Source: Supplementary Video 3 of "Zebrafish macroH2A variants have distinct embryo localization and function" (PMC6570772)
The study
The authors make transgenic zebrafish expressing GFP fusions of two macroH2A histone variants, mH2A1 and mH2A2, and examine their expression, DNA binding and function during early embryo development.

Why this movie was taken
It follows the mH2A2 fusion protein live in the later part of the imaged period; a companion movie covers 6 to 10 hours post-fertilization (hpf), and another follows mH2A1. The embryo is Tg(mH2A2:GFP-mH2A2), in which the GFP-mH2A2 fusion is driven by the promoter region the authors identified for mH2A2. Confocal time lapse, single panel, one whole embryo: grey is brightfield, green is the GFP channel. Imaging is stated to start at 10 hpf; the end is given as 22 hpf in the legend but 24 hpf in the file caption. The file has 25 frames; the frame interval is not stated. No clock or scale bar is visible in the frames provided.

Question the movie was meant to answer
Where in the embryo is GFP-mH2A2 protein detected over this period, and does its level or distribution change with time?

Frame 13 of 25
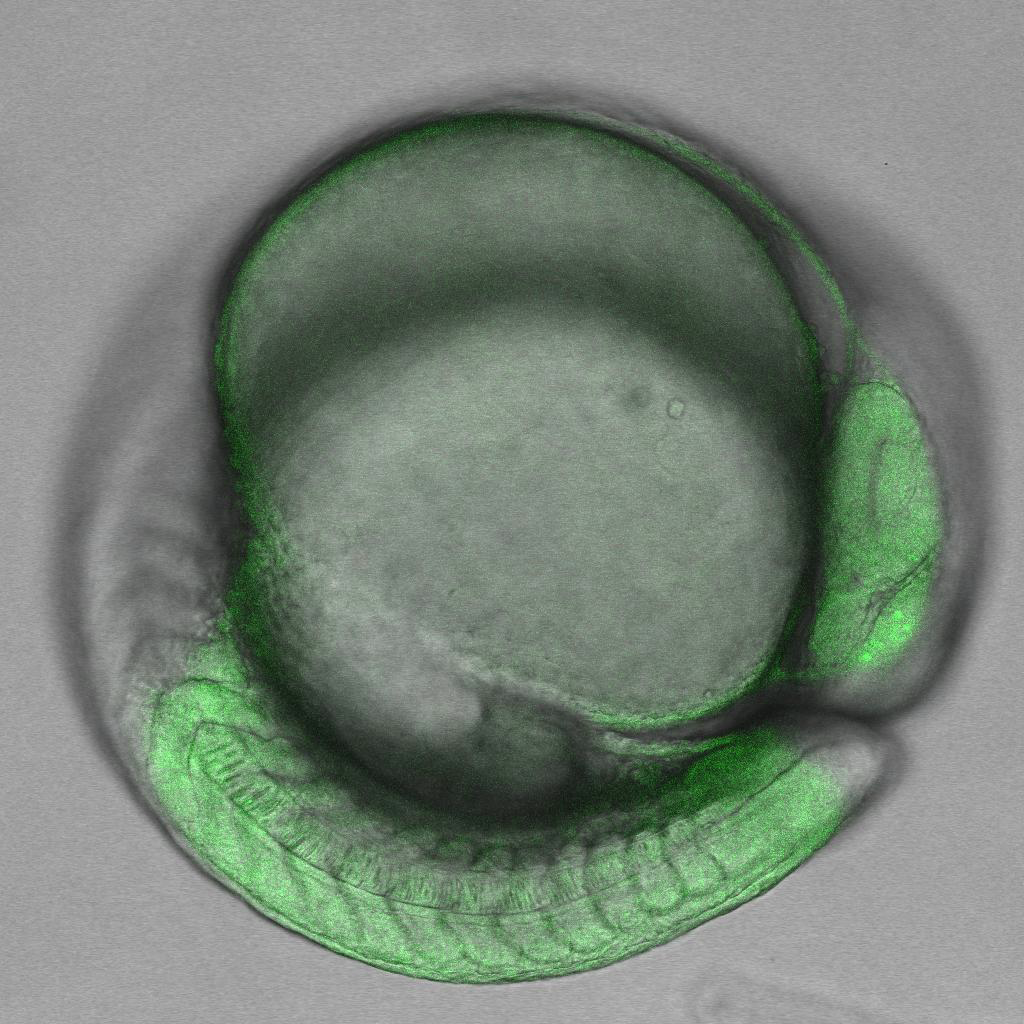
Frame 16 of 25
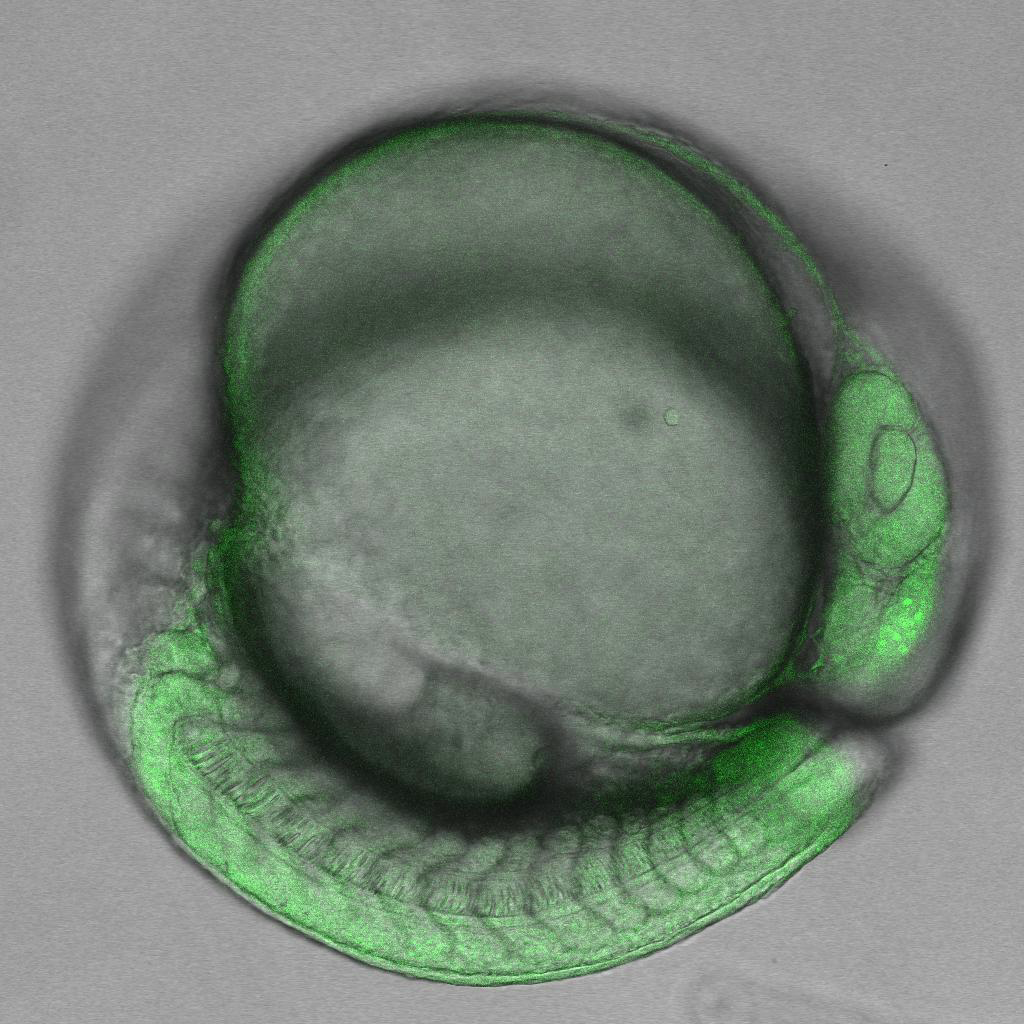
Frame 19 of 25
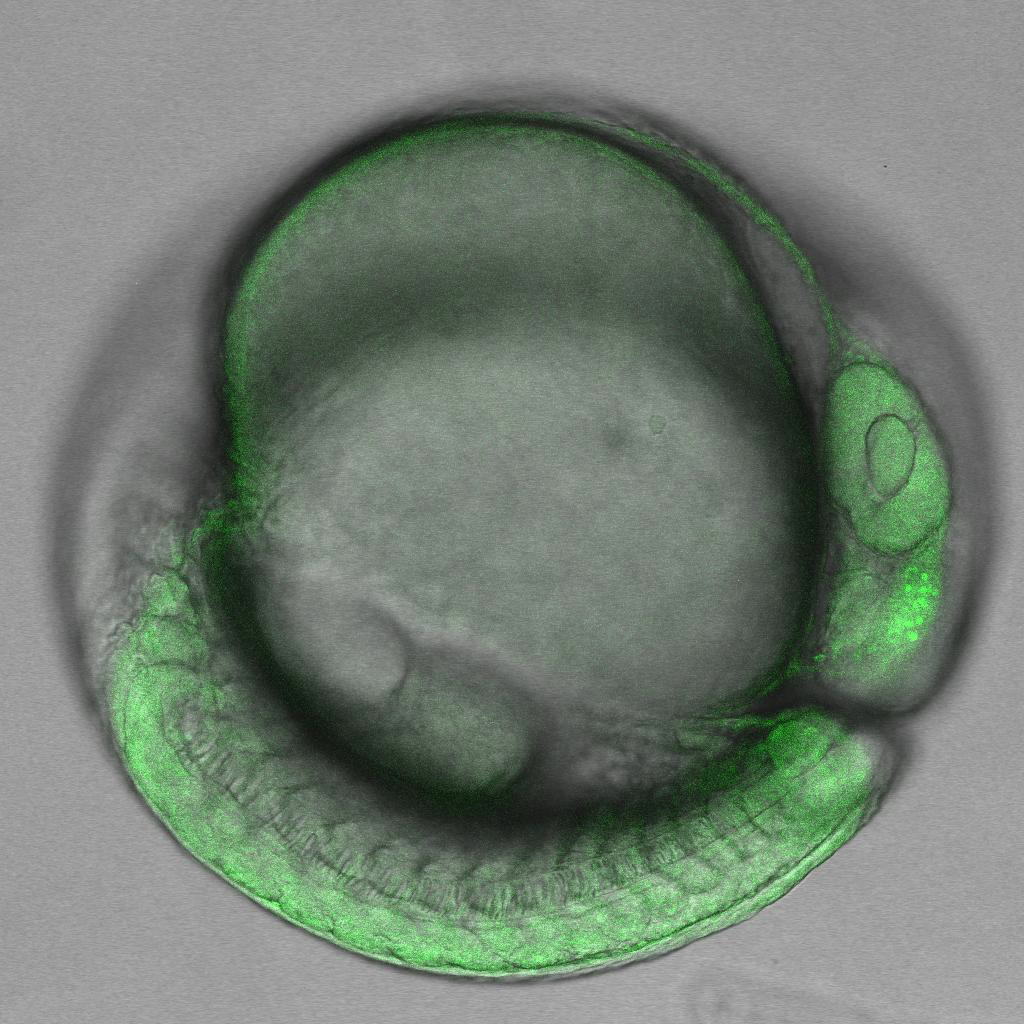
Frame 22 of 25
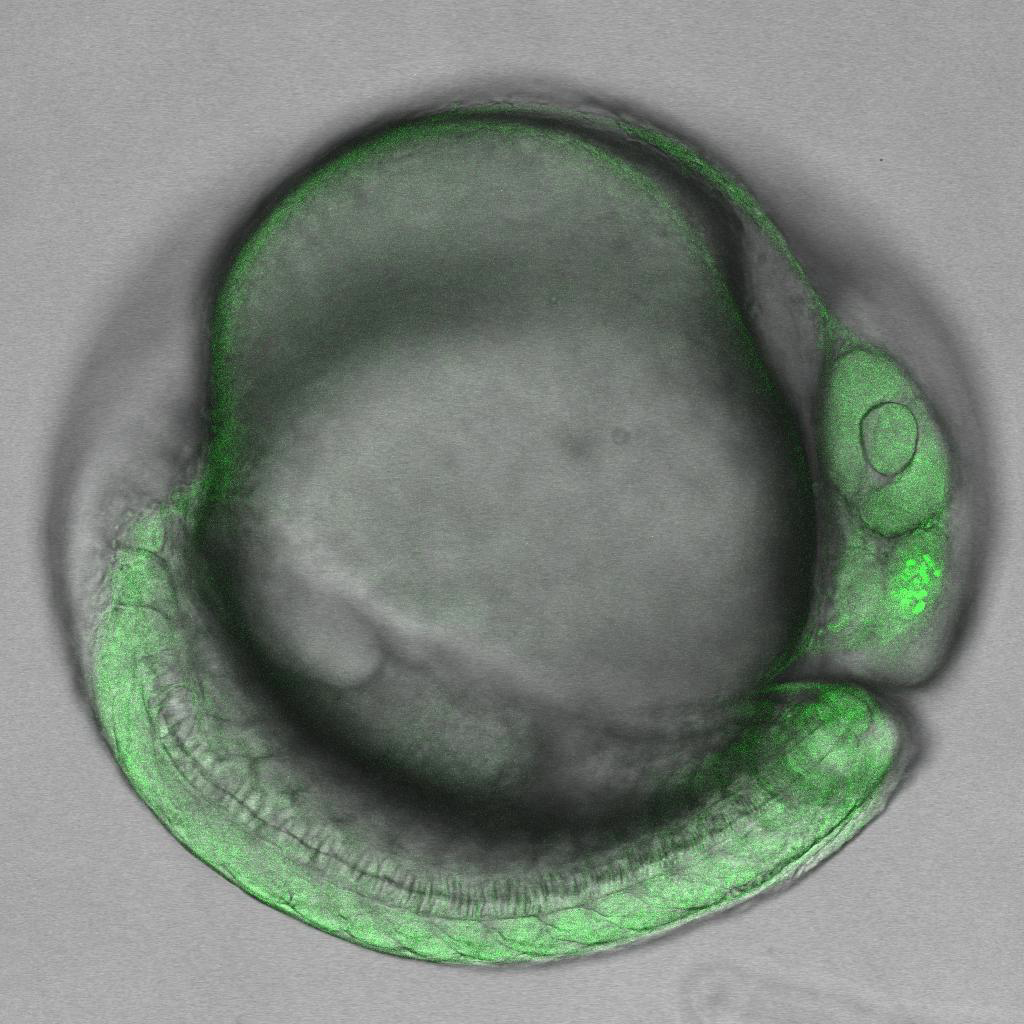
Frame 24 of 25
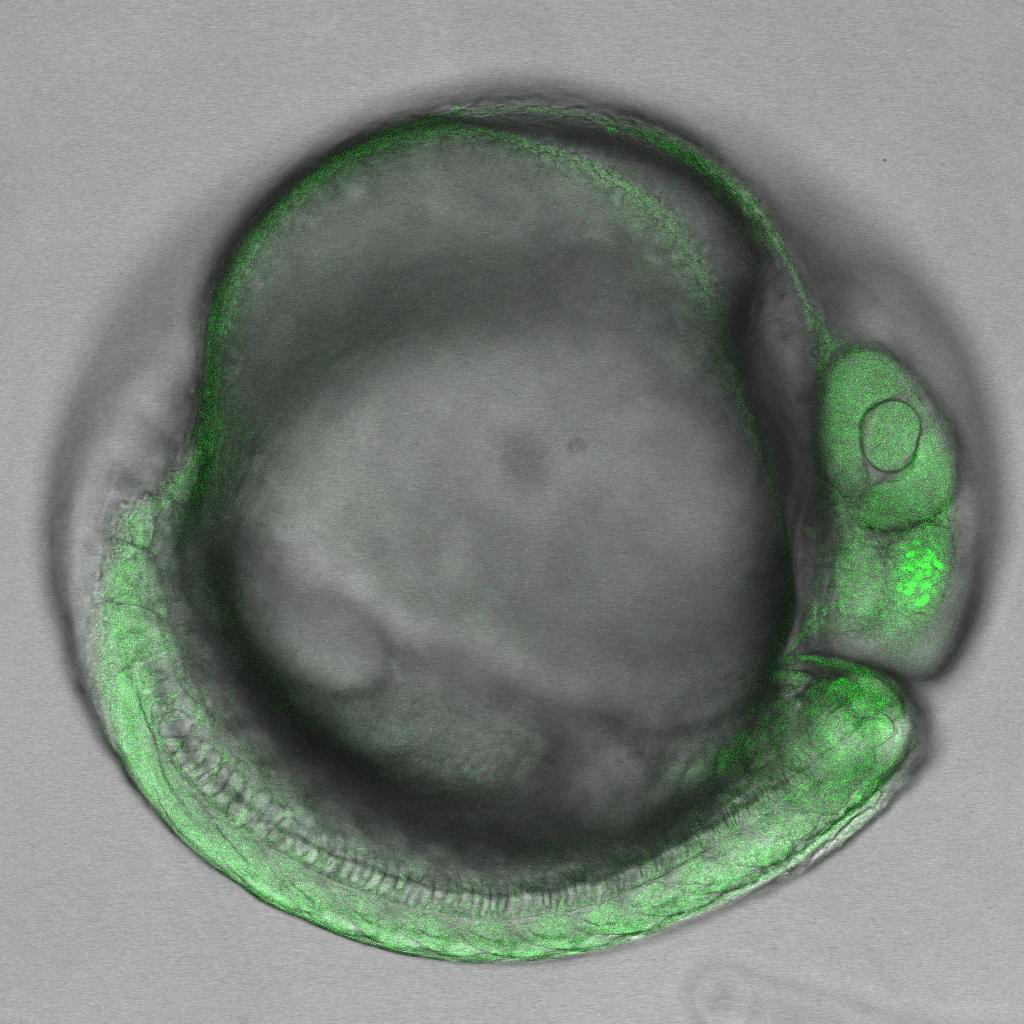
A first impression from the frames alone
A discrete cell cluster becomes bright for GFP-mH2A2, gains units, compacts and persists while the eye stays level. Seen: no resolved spots at frame 10, first bright spots at about frames 11 to 13, roughly ten units by frames 18 to 20, then a compact patch of rounded bodies to frame 24. The adjacent optic cup and lens do not brighten in parallel, so a global gain change is unlikely. Established: olfactory placode cells coalesce beside the anterior forebrain at about this stage, and some olfactory and telencephalic neurons are born early. Inference: cells leaving the cell cycle could accumulate a stable histone variant because division no longer dilutes it, or the promoter region may be more active there. Dying cells, or tissue rolling into the section, remain possible.

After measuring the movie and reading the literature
Future nose cells glow for a histone variant
In one living zebrafish embryo, about a dozen nuclei just in front of the eye, probably in the forming nose, become brighter for a tagged histone variant than the neighbouring eye while their patch grows and then rounds up, but the cell type and the cause are untested.

The decisive tests, a placode or neuron marker, z-stacks and a nuclear reference, do not exist in these files, so cell type and cause stay untested. What follows rests on one live embryo in one plane.

In that embryo a patch between the eye and the front of the head becomes the brightest part of the head for GFP-macroH2A2. Inside the patch there are no detected bright bodies at frames 9-10, two at 11, five at 13 and eleven to thirteen from 18. The window's brightest signal rises from about 80 to 153 display units while eye and trunk stay level, so gain did not change; late frames clip. One part of the first description needs narrowing. The patch grows until about frame 20 and then rounds from 90 x 40 to 75 x 48 pixels at constant area; it does not shrink.

Position, timing and shape fit the olfactory placode, whose early-born neurons gather from stripes into spheres between 15 and 21 hours. The 20-minute interval makes the film about 7.7 hours long; if it ends at 22 hours the patch appears near 18. Frame 1 already has somites, so a 10-hour start cannot be right.

Several measurements cut the other way. The head area in the section grows as the patch appears, and varies later. The wider window held four weak spots at frame 10, and the detector also fires in trunk and tail: 26 of 43 spots lay outside the head window at frame 24. The median peak dips in several frames. Tissue rolling into view could explain the onset, and no nucleus was tracked. Enrichment relative to the eye is safer than brightening over time.

The paper's fixed 24-hour heads give partial support: two of three panels, Fig. 5D and 5F, show a bright cluster beside the eye; Fig. 5C is ambiguous. In 5F most cluster nuclei are pHH3-negative, one or two positive, which does not prove cell-cycle exit. The paper finds mH2A2 in dividing cells too, and its mRNA covers the whole head, so a transgene effect is not excluded.

Neither other movie tests a repeat. Fig. 3B pictures the patch, apparently in this same embryo mirrored, without comment in the text read. Six searches found no report of macroH2A2 in the olfactory placode. As macroH2A enrichment in differentiated cells is already known, this is a modest, unremarked case of a known kind.

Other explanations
1. Already-bright tissue enters the fixed section. For: area grows in frames 8-13 with the onset and varies later. Against: median peak 121 to 153 and bodies 5 to 13 after frame 13 while area is roughly level. About 30% as main cause of the apparent brightening; it would leave the enrichment relative to the eye.
2. Dying or autofluorescent cells. For: bright round bodies. Against: the patch persists for over 4 h; no such cluster seen by eye in the mH2A1 movie. No death stain. About 5%.
3. Denser or smaller nuclei. For: cells are smaller at 24 somites. Against: peaks about twice the eye's brightest level; Fig. 5D cluster lacks raised H3K9me3. No nuclear reference in the movie. About 12%.
4. Mitotic chromatin. For: many pHH3-positive nuclei in Fig. 5F are GFP-bright (possible bleed-through); one or two cluster nuclei are positive. Against: most of the cluster is pHH3-negative. About 3%.
5. Insertion-site or promoter-fragment effect, not endogenous mH2A2. For: mRNA is broad over the head. Not excluded; about 45%, compatible with the best reading.
6. Lack of dilution after cell-cycle exit. For: placode neurons are born early. Against: the paper finds mH2A2 in dividing and non-dividing cells. Untested; about 25%.

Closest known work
Nearest opened: PMC5561127 (Breau et al. 2017, passages read): neurog1:GFP early-born olfactory neurons assemble from stripes into spheres at 15-21 hpf. Same place, time and rounding; no histone variant. What is left as new: the higher GFP-mH2A2 signal in such a patch, in 1 live embryo and 2 of 3 fixed panels.
- PMC6570772 (source, opened): pictures the patch; text reports whole-body expression.
- PMC11666240, PMC5749950 (not opened; openings): olfactory placode morphogenesis and lineages.
- PMC5391221 (not opened): H3.3 replaces most H3 in non-dividing cells; general parallel.
- PMC8232725 (not opened): macroH2A review.
6 searches found no report of macroH2A2 in olfactory placode; they cover open titles and abstracts only, and the older zebrafish macroH2A2 study cited by the source was not found.

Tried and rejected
- Global gain or display change: rejected, eye and trunk flat.
- Detector noise: eye control gives 0-3 spots, but the detector also fires in trunk and tail, so spot presence alone is not specific.
- 'Compacts' as shrinking: rejected, area does not fall; kept as late rounding.
- Fig. 3B as independent repeat: rejected.
- Earlier mH2A2 movie as a negative control: rejected, too early and too dim for the threshold.
- Single-nucleus tracking: not attempted (20 min steps, one plane), so brightening of any one nucleus is not shown.

